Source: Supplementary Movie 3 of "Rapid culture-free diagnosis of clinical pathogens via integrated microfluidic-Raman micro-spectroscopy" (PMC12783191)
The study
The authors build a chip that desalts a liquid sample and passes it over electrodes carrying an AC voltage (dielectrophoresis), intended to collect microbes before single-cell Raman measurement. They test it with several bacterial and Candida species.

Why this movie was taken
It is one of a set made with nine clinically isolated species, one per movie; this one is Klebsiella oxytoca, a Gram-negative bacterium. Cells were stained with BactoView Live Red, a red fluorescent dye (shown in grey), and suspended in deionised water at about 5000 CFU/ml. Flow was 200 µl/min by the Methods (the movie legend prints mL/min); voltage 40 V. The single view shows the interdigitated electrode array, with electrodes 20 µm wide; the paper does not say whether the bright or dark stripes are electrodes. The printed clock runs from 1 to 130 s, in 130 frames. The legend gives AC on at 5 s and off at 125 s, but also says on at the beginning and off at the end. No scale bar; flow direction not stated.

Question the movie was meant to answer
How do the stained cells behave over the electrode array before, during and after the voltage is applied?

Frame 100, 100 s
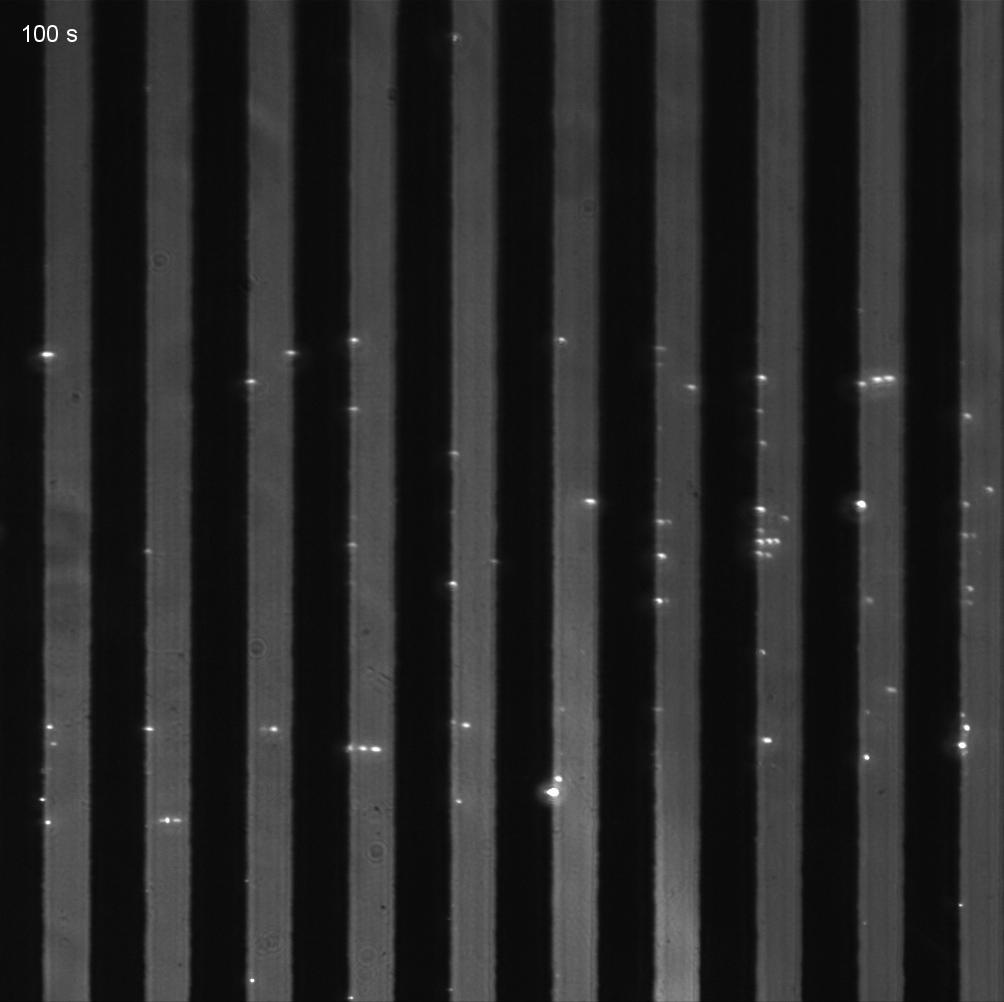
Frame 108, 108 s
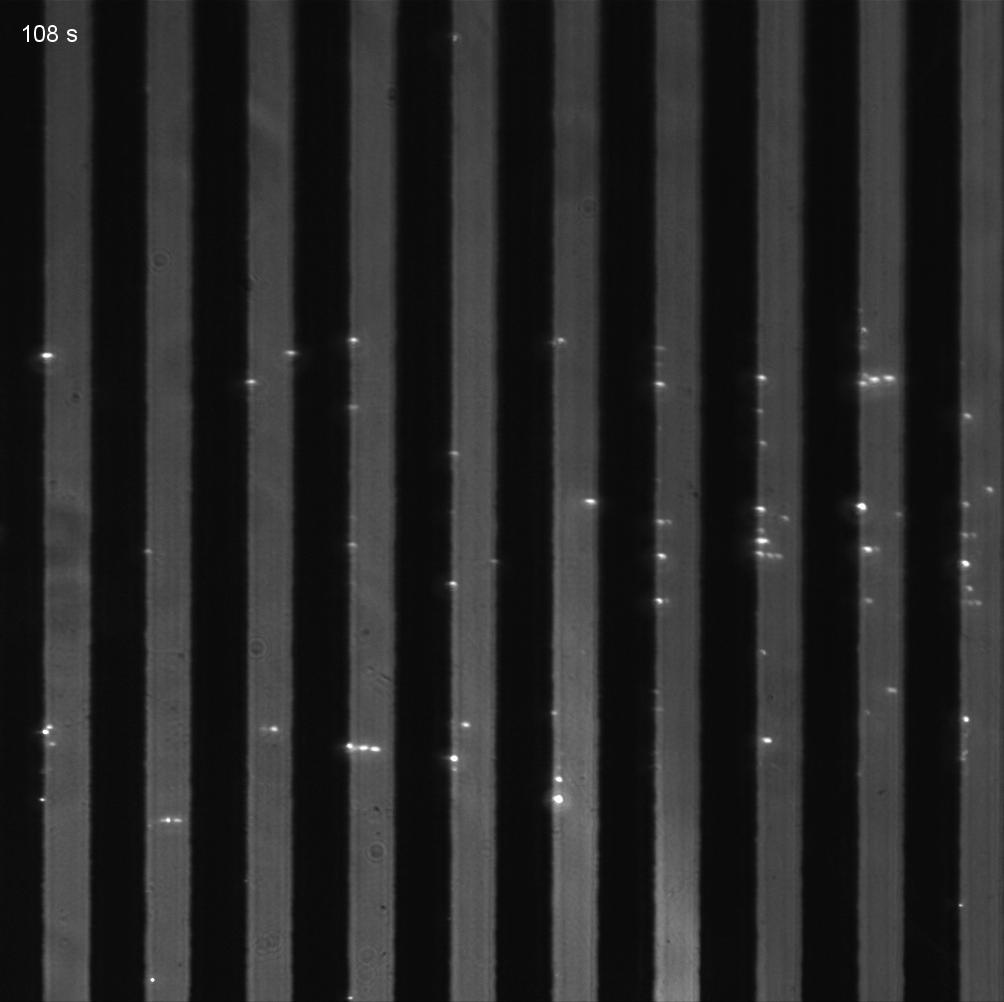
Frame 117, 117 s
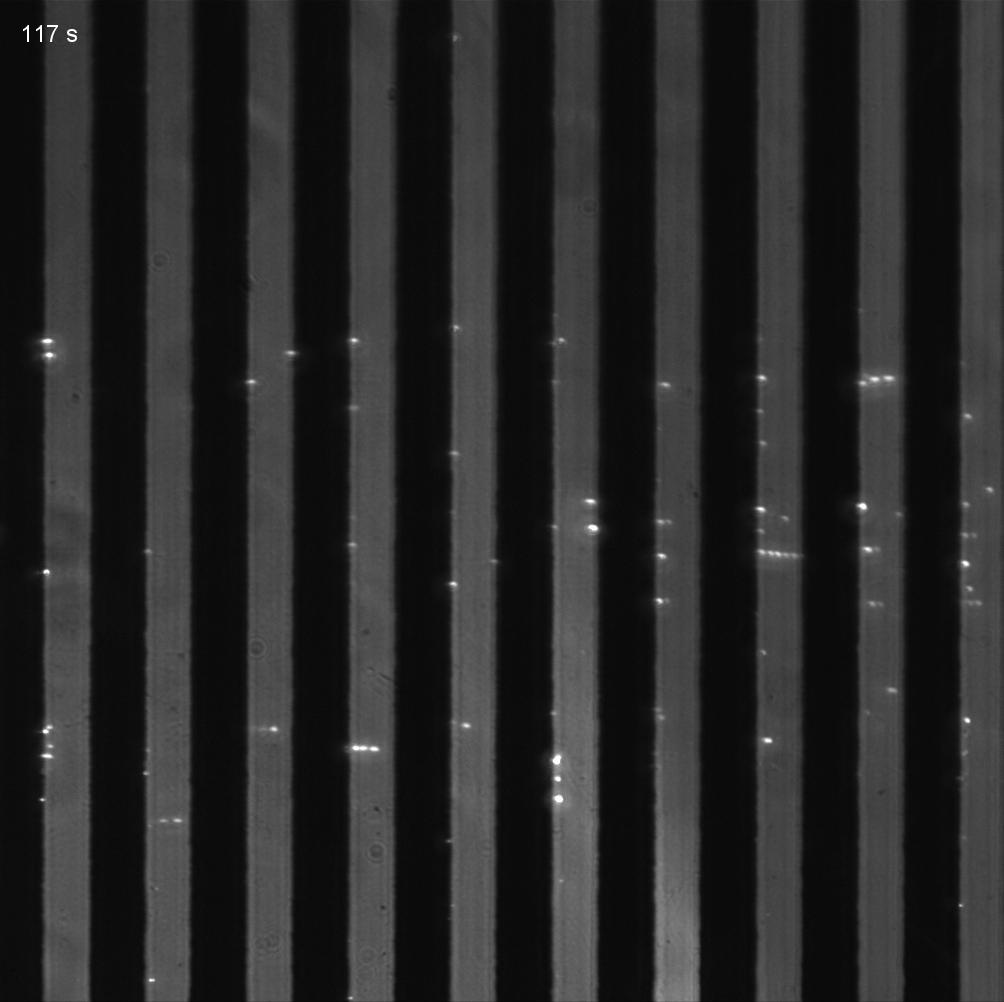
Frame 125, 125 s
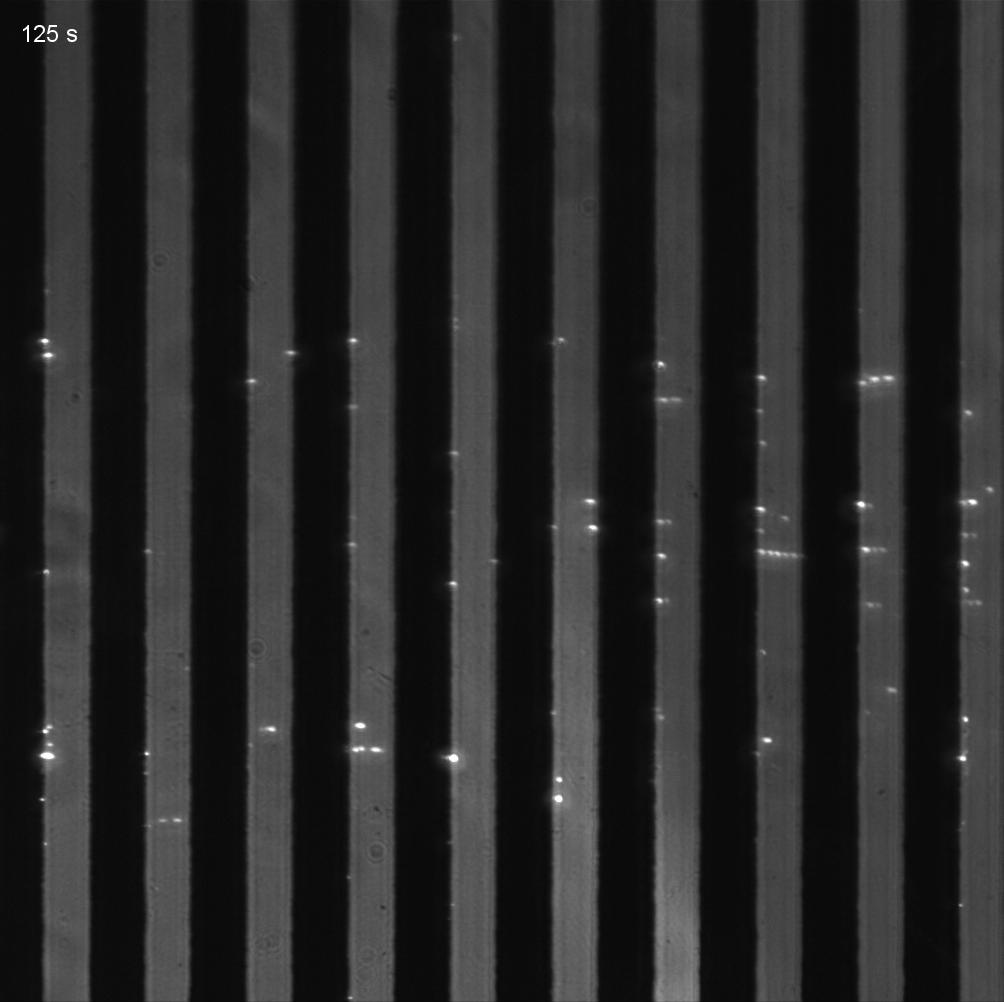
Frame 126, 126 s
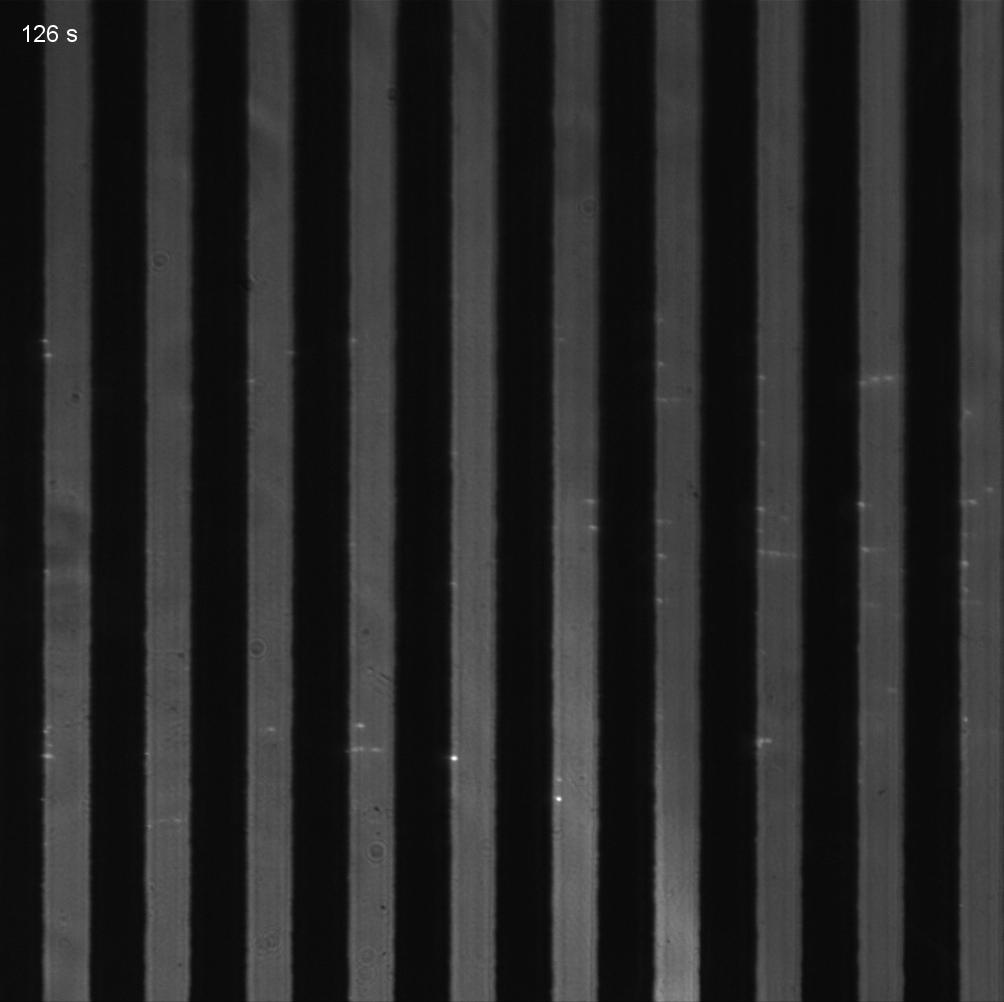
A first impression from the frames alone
Two parallel cell rows become one chain that bridges the whole bright stripe and then stops growing. Frames: at 104 s a bright edge body sits beside a row of about three. At 111 s there are two short rows. By 114-115 s there is one line of about six spots reaching from border to border, and it persists to 125 s with no clear gain in length while other cells exchange. Established: polarised particles attract end to end along the field and repel side by side. Inference: the chain formed by transfer between rows, not only by new arrivals, and its length may be capped by the stripe width. If bright stripes are electrode gaps, this would be a cellular bridge between electrodes that could distort the local field and stabilise itself. A dilute suspension building such a bridge within two minutes is not described in the background.

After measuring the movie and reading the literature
Two bacterial rows snap into one spanning chain
In one event, a row of about three trapped bacteria vanished in the same video frame in which the neighbouring row of about four became a six-spot chain spanning one bright stripe of the electrode array, most likely by jumping sideways into it; this looks like ordinary chaining of cells in an alternating field, and nothing shows that the chain stabilises itself.

Bacteria held by an alternating field behave like small dipoles: they attract end to end along the field and repel side by side. The first reader noticed two short rows of Klebsiella oxytoca becoming one chain across a bright stripe. The pixels confirm it, as a single event.

At 111-112 s there is an upper row of three spots and, 11-12 pixels below, a dimmer row of four. At 114 s the upper row is gone and the lower one has six spots reaching from border to border. The frame between is a mixture, about 65% old picture and 35% new, and five subregions, including the vanished row and the new tip, agree (0.63-0.66). Loss above and extension below therefore fall in one exposure. The old row's three faint outer spots reappear about 15 pixels further out in the same brightness order. Cells seem to have entered at the border end and pushed the rest outward. Against this, total light falls 18%, only about half of the upper row's lost light reappears below, and the upper row as a rigid body does not match the new chain. Transfer is a strong inference, not a tracked path. Earlier growth was mixed, with a likely new arrival at 109-111 s.

The larger reading is not supported. The chain keeps its length and light for its last 12 frames, but a non-spanning row lasted 29 frames in the same place and a single edge cell over 60. Spanning chains occur in two of five other movies, mostly K. pneumoniae. There, of four sites measured, two went on gaining light after spanning and two did not, while visible length stopped at the stripe in all four. So a length cap is seen; a general halt in growth is not. The cap may be optical, since almost no spot is ever detected deep in a dark stripe. Whether the chain crosses a gap is open: Fig. 4a shows metal as bright, while field physics favours bright stripes being gaps. Cause and electrical effect are untested.

The paper prints this chain in Supplementary Fig. S4 at 120 s without comment; its text speaks of accumulation at edges. Pearl-chain-like cell clusters bridging comb electrodes are known (PMC9230527), as is microbial chaining in AC fields (PMC5371777). What is left is one recorded sideways merger, a small example of familiar physics. Faster imaging with identified electrodes and impedance recording would settle the rest.

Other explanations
1) The upper row washed away while other cells arrived below. Against: loss, tail shift and new tip share one exposure, and the tail shifted rather than gaining spots at its tip. For: 18% light loss and no rigid-body match. About 20%.
2) The length cap is optical: parts over dark stripes are hidden by opaque metal. For: of about 73,000 spot detections in five movies (many repeats of the same cells) almost none lie more than about 15 px into a dark stripe. Equally, chains may end at the electrode edge. About 50%, untested.
3) Bright stripes are electrodes, so nothing is bridged. For: Fig. 4a shows bus bars and fingers bright. Against: a chain lying flat across a metal strip is hard to explain by field lines. About 30%, untested.
4) Splice, drift, clipping or blur. Static cells stay put, clipping is negligible, frame 113 fits a simple mixture. Under 3%.
5) New arrivals alone. Likely for 109-111 s, rejected for 113 s because total light fell.

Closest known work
Nearest, opened: PMC9230527. Chondrocytes on comb electrodes (20 um lines, 80 um spacing) under positive dielectrophoresis form pearl-chain-like clusters that bridge adjacent electrodes. Same: bridging chains on comb electrodes. Differs: mammalian cells, denser suspension, no row merger followed. What is left as new: only a single recorded sideways merger of short bacterial rows.
PMC5371777, opened: AC chaining of phytoplankton against field, frequency, time and density. Differs: 2-mm gap, dense, no merger in the passages read.
PMC6187656, opened: pearl chains tumbling in flow over electrodes. Differs: polymer beads, no insertion in the passages read.
PMC6175930, opened: E. coli concentrated at a 25 um coplanar gap; no chain merger in the passages read.
PMC4555105, not opened (listed): chain-chain clusters of colloids in a field.

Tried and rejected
Rigid translation of the upper row (residual over 40). Exact cell bookkeeping: 7 spots became 6 with 18% less light, so one-to-one transfer is not shown. The same exposure-mixture test on K. pneumoniae steps was not clean: frame 108 left residual 13.8 against 23.6 between states, frame 124 left 7.0 against 19.2; frame 109 fitted better (4.6 against 22.1) and frame 115 was nearly unmixed (2.5 against 11.2). One-exposure merging is therefore shown only in the main movie. The first chain detector fragmented tracks and was replaced by a stripe-coverage test, which still counts some chains twice. Stripe widths printed in a check were miscomputed and not used; the width of 45 px is from a check. Electrode polarity could not be settled from Fig. 4.

